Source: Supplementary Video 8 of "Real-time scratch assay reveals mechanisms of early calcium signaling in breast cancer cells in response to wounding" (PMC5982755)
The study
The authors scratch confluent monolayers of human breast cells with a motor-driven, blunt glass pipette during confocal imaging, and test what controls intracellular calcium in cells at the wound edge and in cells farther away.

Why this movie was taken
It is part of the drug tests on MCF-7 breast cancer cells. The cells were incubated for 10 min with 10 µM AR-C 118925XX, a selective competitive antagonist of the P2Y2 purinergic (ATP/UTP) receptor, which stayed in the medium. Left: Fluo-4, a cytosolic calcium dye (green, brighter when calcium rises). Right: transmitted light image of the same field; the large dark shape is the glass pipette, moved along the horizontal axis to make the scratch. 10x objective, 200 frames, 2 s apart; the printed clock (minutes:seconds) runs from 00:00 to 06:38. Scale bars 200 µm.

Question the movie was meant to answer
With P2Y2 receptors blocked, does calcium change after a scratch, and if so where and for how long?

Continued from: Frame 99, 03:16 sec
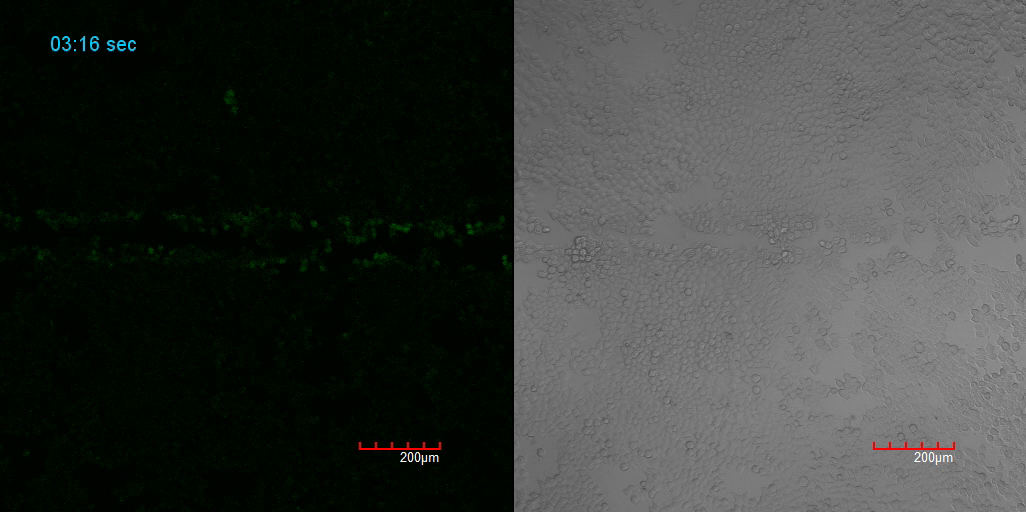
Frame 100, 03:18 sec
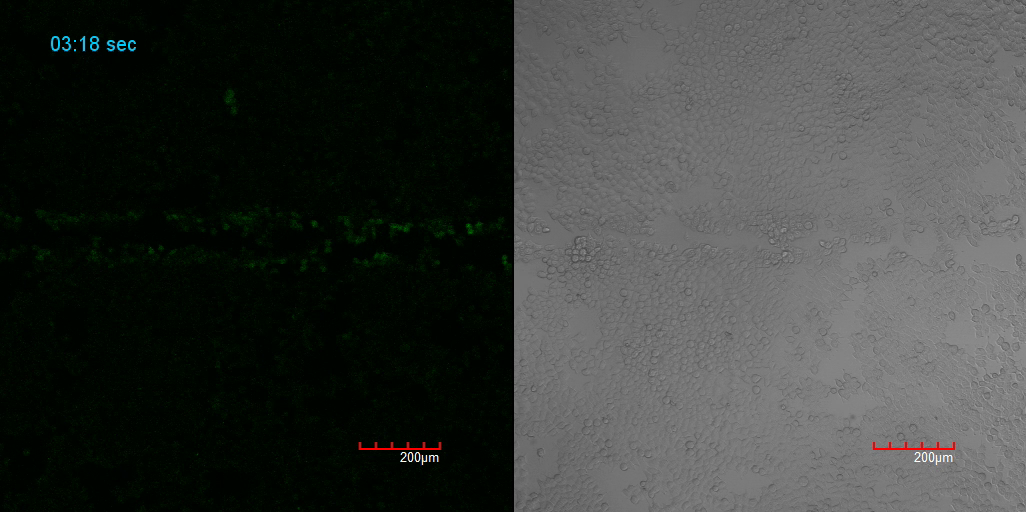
The wound-edge cells did not visibly change over these 2 s. The same margin cells keep their Fluo-4 signal, the outer sheet stays near rest, and the cells hold their outlines and positions, so calcium entry and removal probably remain close to balance.

The margin now glows most strongly along the last-cut stretch, but only on one side. The opposite margin there borders the patchiest part of the monolayer and has few bright cells left, none as bright. The first-cut stretch is the dimmest on both sides. Loose packing therefore does not predict lasting calcium. Differences in how each stretch was torn, how much dye its cells kept, and how well they resealed are likelier reasons, although the movie cannot separate them. This fits a lasting defect or open channels in each injured cell rather than signals passed through the sheet, and adds nothing about P2Y2.

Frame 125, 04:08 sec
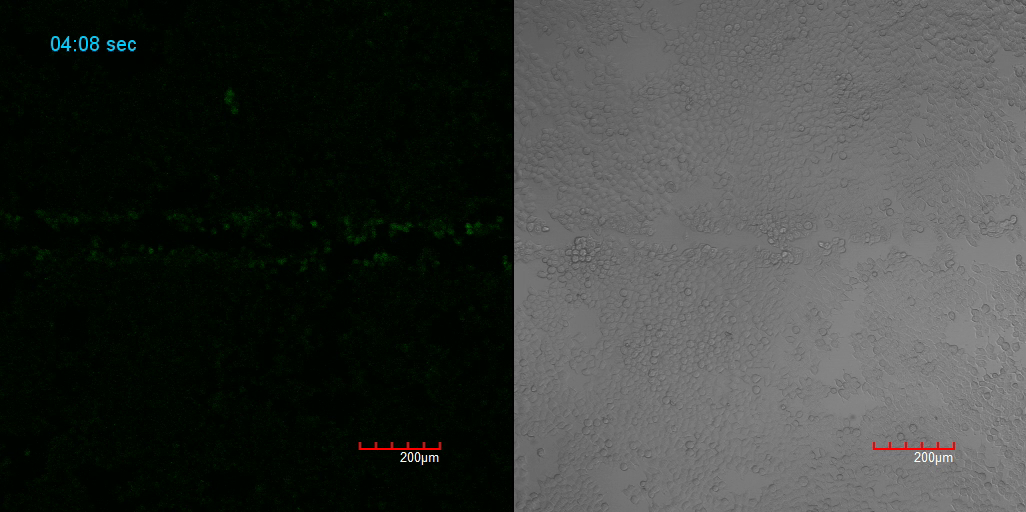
The wound-edge cells still hold raised calcium four minutes after the scratch, but it keeps slipping down. Over these 50 s margin Fluo-4 falls by about a seventh, gradually and without individual cells shutting off, while the brightest cells stay recognisable. Removal by the pumps probably slightly exceeds entry, as damage-opened or store-operated channels close or damaged membrane finishes resealing. Slow dye loss could contribute; bleaching or focus drift is less likely, because the distant cluster does not dim.

No strong late wave enters the outer sheet, which is settling slowly after its weak early rise. The last-cut flap meanwhile draws back by a further 5 µm or so toward its attachment, and a string of margin cells nearby has gathered into a compact clump. Cells away from the wound stay still, so this is probably contraction or rounding of torn tissue rather than drift. The margins do not spread into the lane, so the falling calcium is not accompanied by visible migration.

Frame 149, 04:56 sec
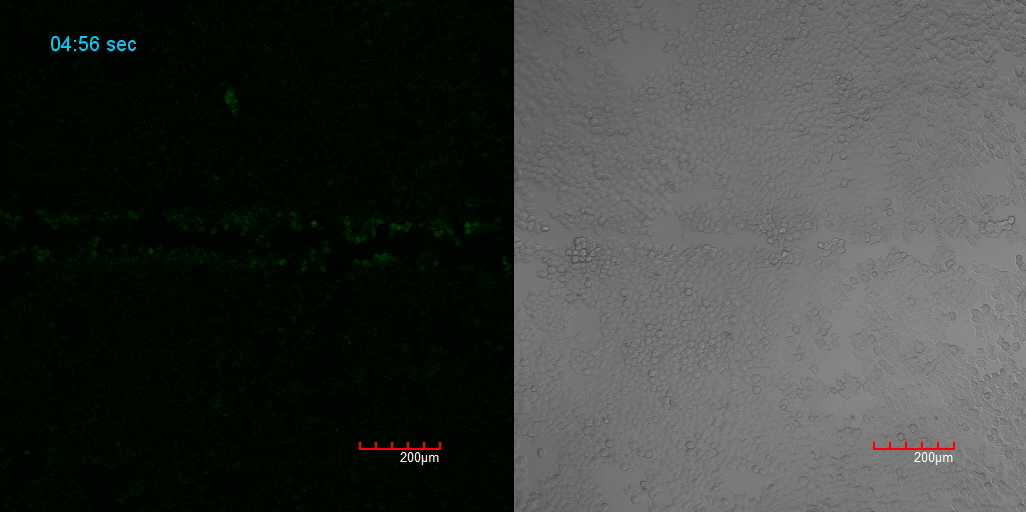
The wound-edge cells continue their very slow calcium decline nearly five minutes after the scratch. Fluo-4 loses about an eighth of its remaining margin signal over these 48 s, including in the cells that had stood out as brightest, so neighbours along each margin now look more alike. No cell shuts off abruptly, and the same cells remain recognisable. This could mean that the most heavily loaded cells are finally reducing entry, with the pumps still working, as plasma-membrane calcium pumps run faster when calcium is high. The distant cluster does not dim, so bleaching is unlikely to explain the change.

The margin is still above the outer sheet, so recovery is incomplete. That sheet shows no strong late wave. The last-cut flap keeps shortening by a few micrometres, while the clumps and the rest of the margin stay beside the open part of the lane. The lasting response therefore remains local, compatible with P2Y2 blockade without establishing it.

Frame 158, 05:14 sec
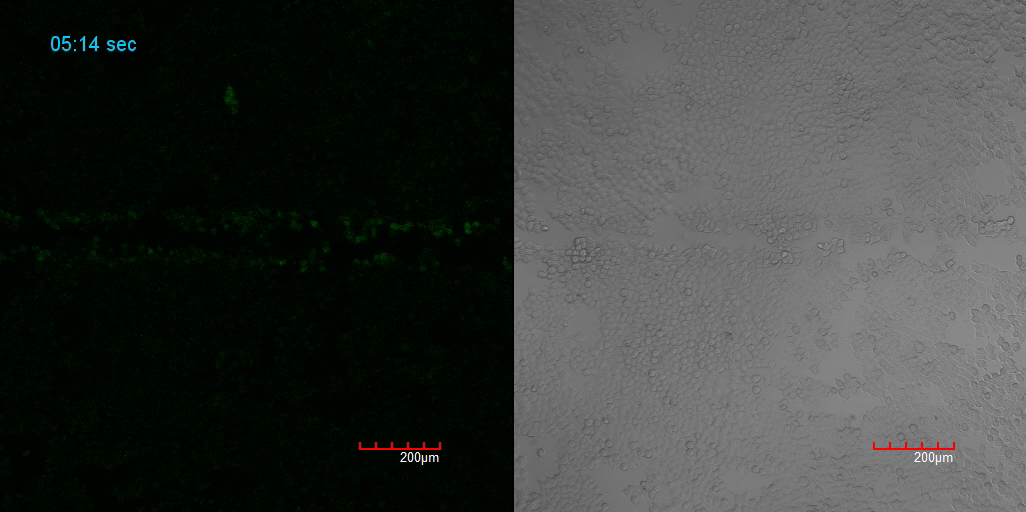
The wound-edge cells did not visibly change over these 18 s. The same margin cells keep a weak Fluo-4 signal above the outer sheet, and the slow decline is too gradual to stand out in so short a stretch. No late wave appears, and the cells and rounded clumps hold their positions beside the lane.

AR-C 118925XX is a competitive antagonist [PMC9832182], so very high ATP can partly overcome it. Cytosol holds millimolar ATP, and cells touching ruptured neighbours could briefly have met enough to activate some P2Y2. The early margin response may therefore not have been wholly P2Y2-independent, even with the drug present. The same shortfall, or receptors the drug spares, could explain the weak early rise farther out, where nucleotide was more dilute. That spilled ATP should by now be largely dispersed or broken down, so it probably does not sustain the remaining signal; lasting calcium entry or slow removal in injured cells fits better.

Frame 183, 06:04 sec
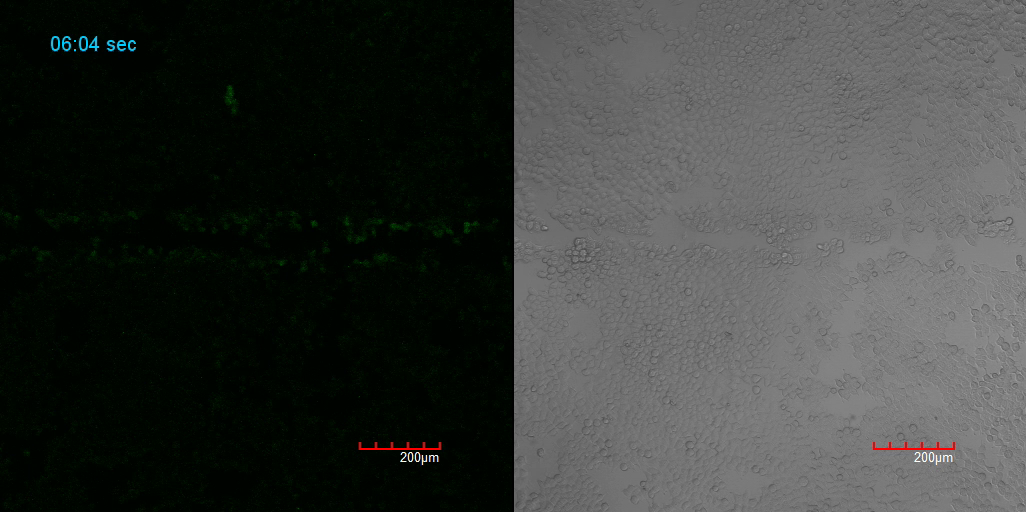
The wound-edge cells are still bringing their calcium down very slowly six minutes after the scratch, and the two margins are not alike. Over these 50 s, Fluo-4 weakens by roughly an eighth along both, slightly more in the margin bordering the patchier part of the monolayer, whose last-cut stretch has almost returned to the level of the sheet. The opposite margin keeps more of its bright cells. The distant cluster does not dim, so bleaching is not the main cause. The pumps probably still outpace a dwindling calcium entry, at rates set by each cell's damage, although gradual dye loss could look similar.

In other cells, small membrane tears usually reseal within seconds to a few minutes, so the remaining signal probably reflects lingering channel entry or impaired pumping more than open holes. The outer sheet shows no strong late wave. The last-cut flap has tightened by only a few more micrometres, so its contraction is slowing, and the margins have not visibly spread into the lane.

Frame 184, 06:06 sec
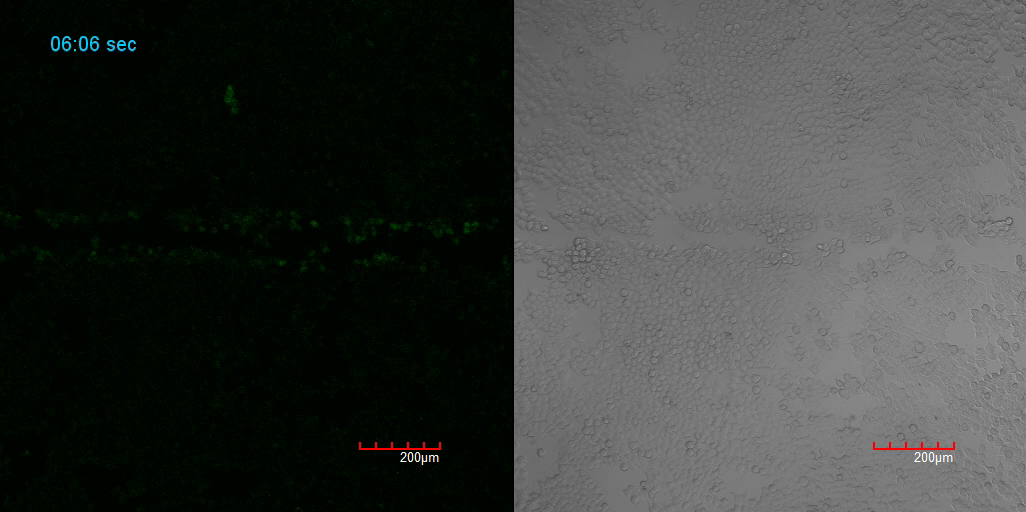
The wound-edge cells did not visibly change over these 2 s. The same margin cells keep a weak Fluo-4 signal above the outer sheet, so their calcium recovery is still incomplete, and no late wave appears. The margin bordering the patchier part of the monolayer remains the dimmer one, with only frame-to-frame flicker.

The ragged margin cells and rounded clumps keep their outlines over this interval. The movements seen in earlier minutes were recoil and rounding of torn tissue, mostly drawing back rather than advancing. They say little about whether the calcium rise prepares cells to migrate: epithelial sheets typically advance at roughly 10-30 µm per hour, so six minutes would give only 1-3 µm, hard to detect at this magnification. Any healing response to the raised calcium would fall after this recording.

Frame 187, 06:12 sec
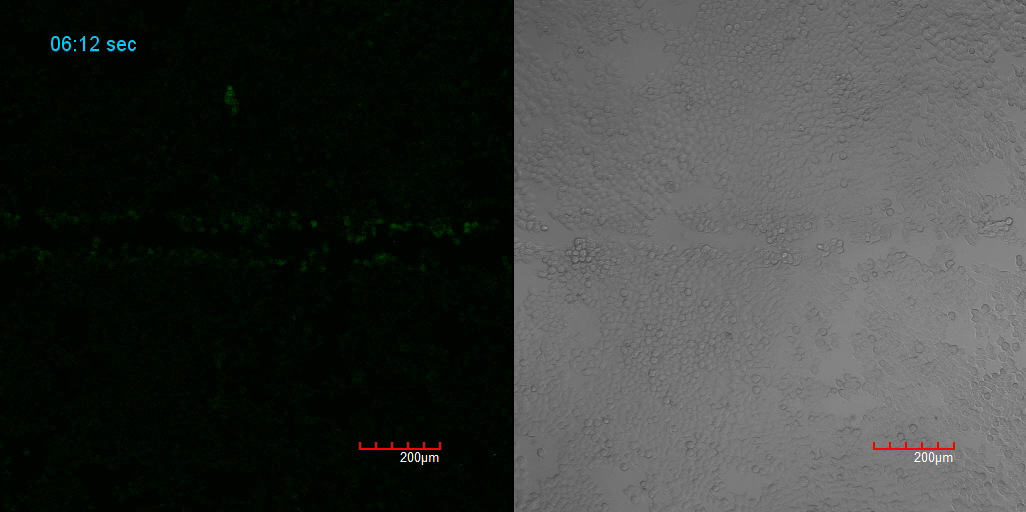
The wound-edge cells did not visibly change over these 6 s. The same margin cells keep a weak Fluo-4 signal above the outer sheet, varying only by flicker, and no cell switches on or shuts off. Calcium entry therefore probably still nearly balances removal, with any net decline too slow to see here. The margin cells and rounded clumps also hold their outlines beside the lane.

The outer sheet's behaviour also bears on receptors the drug should spare. AR-C 118925XX is selective for P2Y2, so P2X channels or other P2Y receptors, if MCF-7 cells carry enough of them, could still have answered spilled nucleotides. The outer cells gave only a weak early rise and a few isolated flashes, so such receptors did not restore a strong wave. Whether the small remainder came through them or through incompletely blocked P2Y2 cannot be told here; a higher antagonist dose or a broader P2 blocker would help separate the two.

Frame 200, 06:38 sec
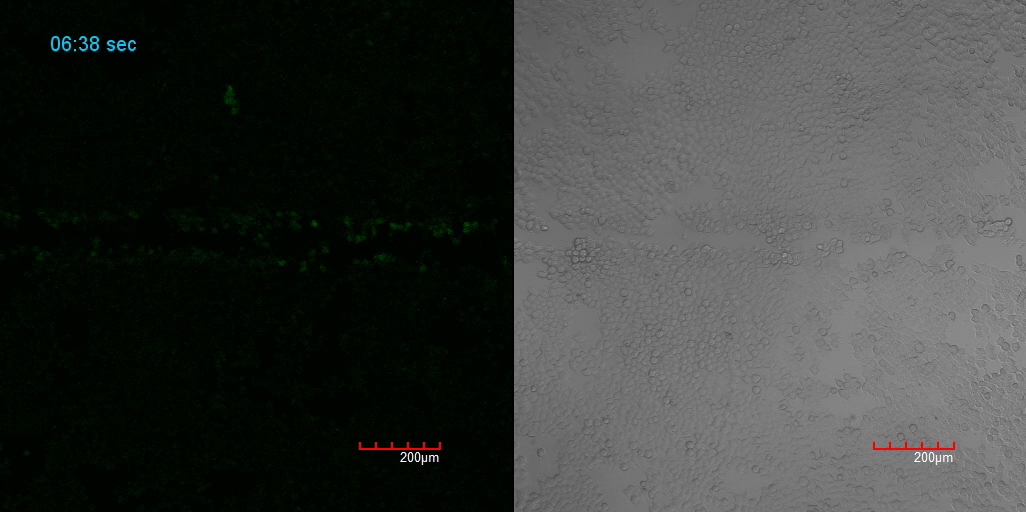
The wound-edge cells did not visibly change over these last 26 s. The same margin cells keep a weak Fluo-4 signal above the outer sheet, with differences no larger than flicker, and no cell flashes on or shuts off. Their calcium recovery is therefore still incomplete as the recording ends, and the lane remains open except where the recoiled heap bridges it.

Taken together, the movie shows that scratching raises calcium within about 2 s in the two or three cell rows at the edge. About half of that rise clears by 00:40 and about four fifths by 04:08, and a dwindling remainder lasts more than six minutes. Direct injury with lingering calcium entry probably explains this better than P2Y2 signalling. Only a weak, delayed rise spread through the outer sheet, far smaller than the wave in the same study's untreated scratch, as expected if P2Y2 normally relays spilled ATP and the drug blocks most of that relay.

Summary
MCF-7 cells normally keep cytosolic calcium low with plasma-membrane and ER pumps. In other epithelia, wounding raises calcium by direct entry into injured cells and by spilled ATP acting on neighbours through P2Y2, Gq and IP3. Here the sheet was at rest at 00:00, apart from one bright cluster. As the pipette tore a lane (00:02-00:06), Fluo-4 rose within one or two 2 s frames in about two or three cell rows along each margin. That speed and confinement suggest calcium entry through damaged membrane or stretch-activated channels, though fast store release remains possible. About half of the margin signal was gone by 00:40 and nearly 60% by 00:56, probably as cells resealed and pumped calcium out, and partly as ruptured cells lost dye. The rest declined slowly without a true plateau and was still above the outer sheet at 06:38. A weak, delayed rise meanwhile spread outward through intact cells, fading with distance. Displaced tissue recoiled, bridging the lane at one heap, and stretched flaps shortened over minutes, but the margins did not visibly migrate.

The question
Yes: with P2Y2 probably blocked, calcium still rises after a scratch, strongly only in the wound-edge cells. The rise begins within about 2 s (00:02-00:06), falls by more than half by 00:56, and persists weakly for more than six minutes (01:46, 02:58, 04:56, 06:38). The outer sheet is not silent: Fluo-4 roughly doubles in cells nearest the wound and rises less farther out, half-way by about 00:16 some 100 µm from the edge and 00:36 some 300 µm away, then subsides over minutes. A few isolated outer cells also flash.

In the same study's untreated scratch, cells out to roughly 250 µm brighten several-fold within about half a minute, so the strong wave is missing here, as P2Y2 blockade predicts. The movie answers where and for how long well for large changes. It leaves unsettled whether the weak remainder uses incompletely blocked P2Y2 or other receptors. The treatment is inferred from file order, and the comparison is between single scratches with different dye brightness and pipette speed.

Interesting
Individual margin cells recover very unevenly: some fade within a minute while others stay bright past six. Some heaped cells fade to the level of the resting sheet, which probably means lost dye rather than recovered calcium. I am confident of the unevenness, less of its cause. In the same study, calcium-free medium abolished the lasting margin signal, which favours entry from outside. A store-operated channel blocker and a membrane-impermeant dye added before or after scratching would help separate channel entry from open tears.

The weak outward rise is easy to miss because single cells barely exceed noise. Its delay grows with distance and the cell-free patches do not brighten, so I am fairly sure it is a cell response. Diffusing nucleotide is the likeliest carrier. A higher antagonist dose, or apyrase together with the antagonist, would test it.

Strings and flaps of torn cells draw back by 20-30 µm over six minutes while cells away from the wound stay still. I am sure of the movement; calcium-driven actomyosin contraction is only a guess, since elastic recoil and rounding would look similar. A myosin inhibitor would test it.

Cells bordering natural gaps away from the scratch stay close to the level of the outer sheet. A free edge alone may therefore not sustain raised calcium. I am moderately sure, as these cells have had time to adapt. Lifting a barrier insert to expose an uninjured edge would test it.

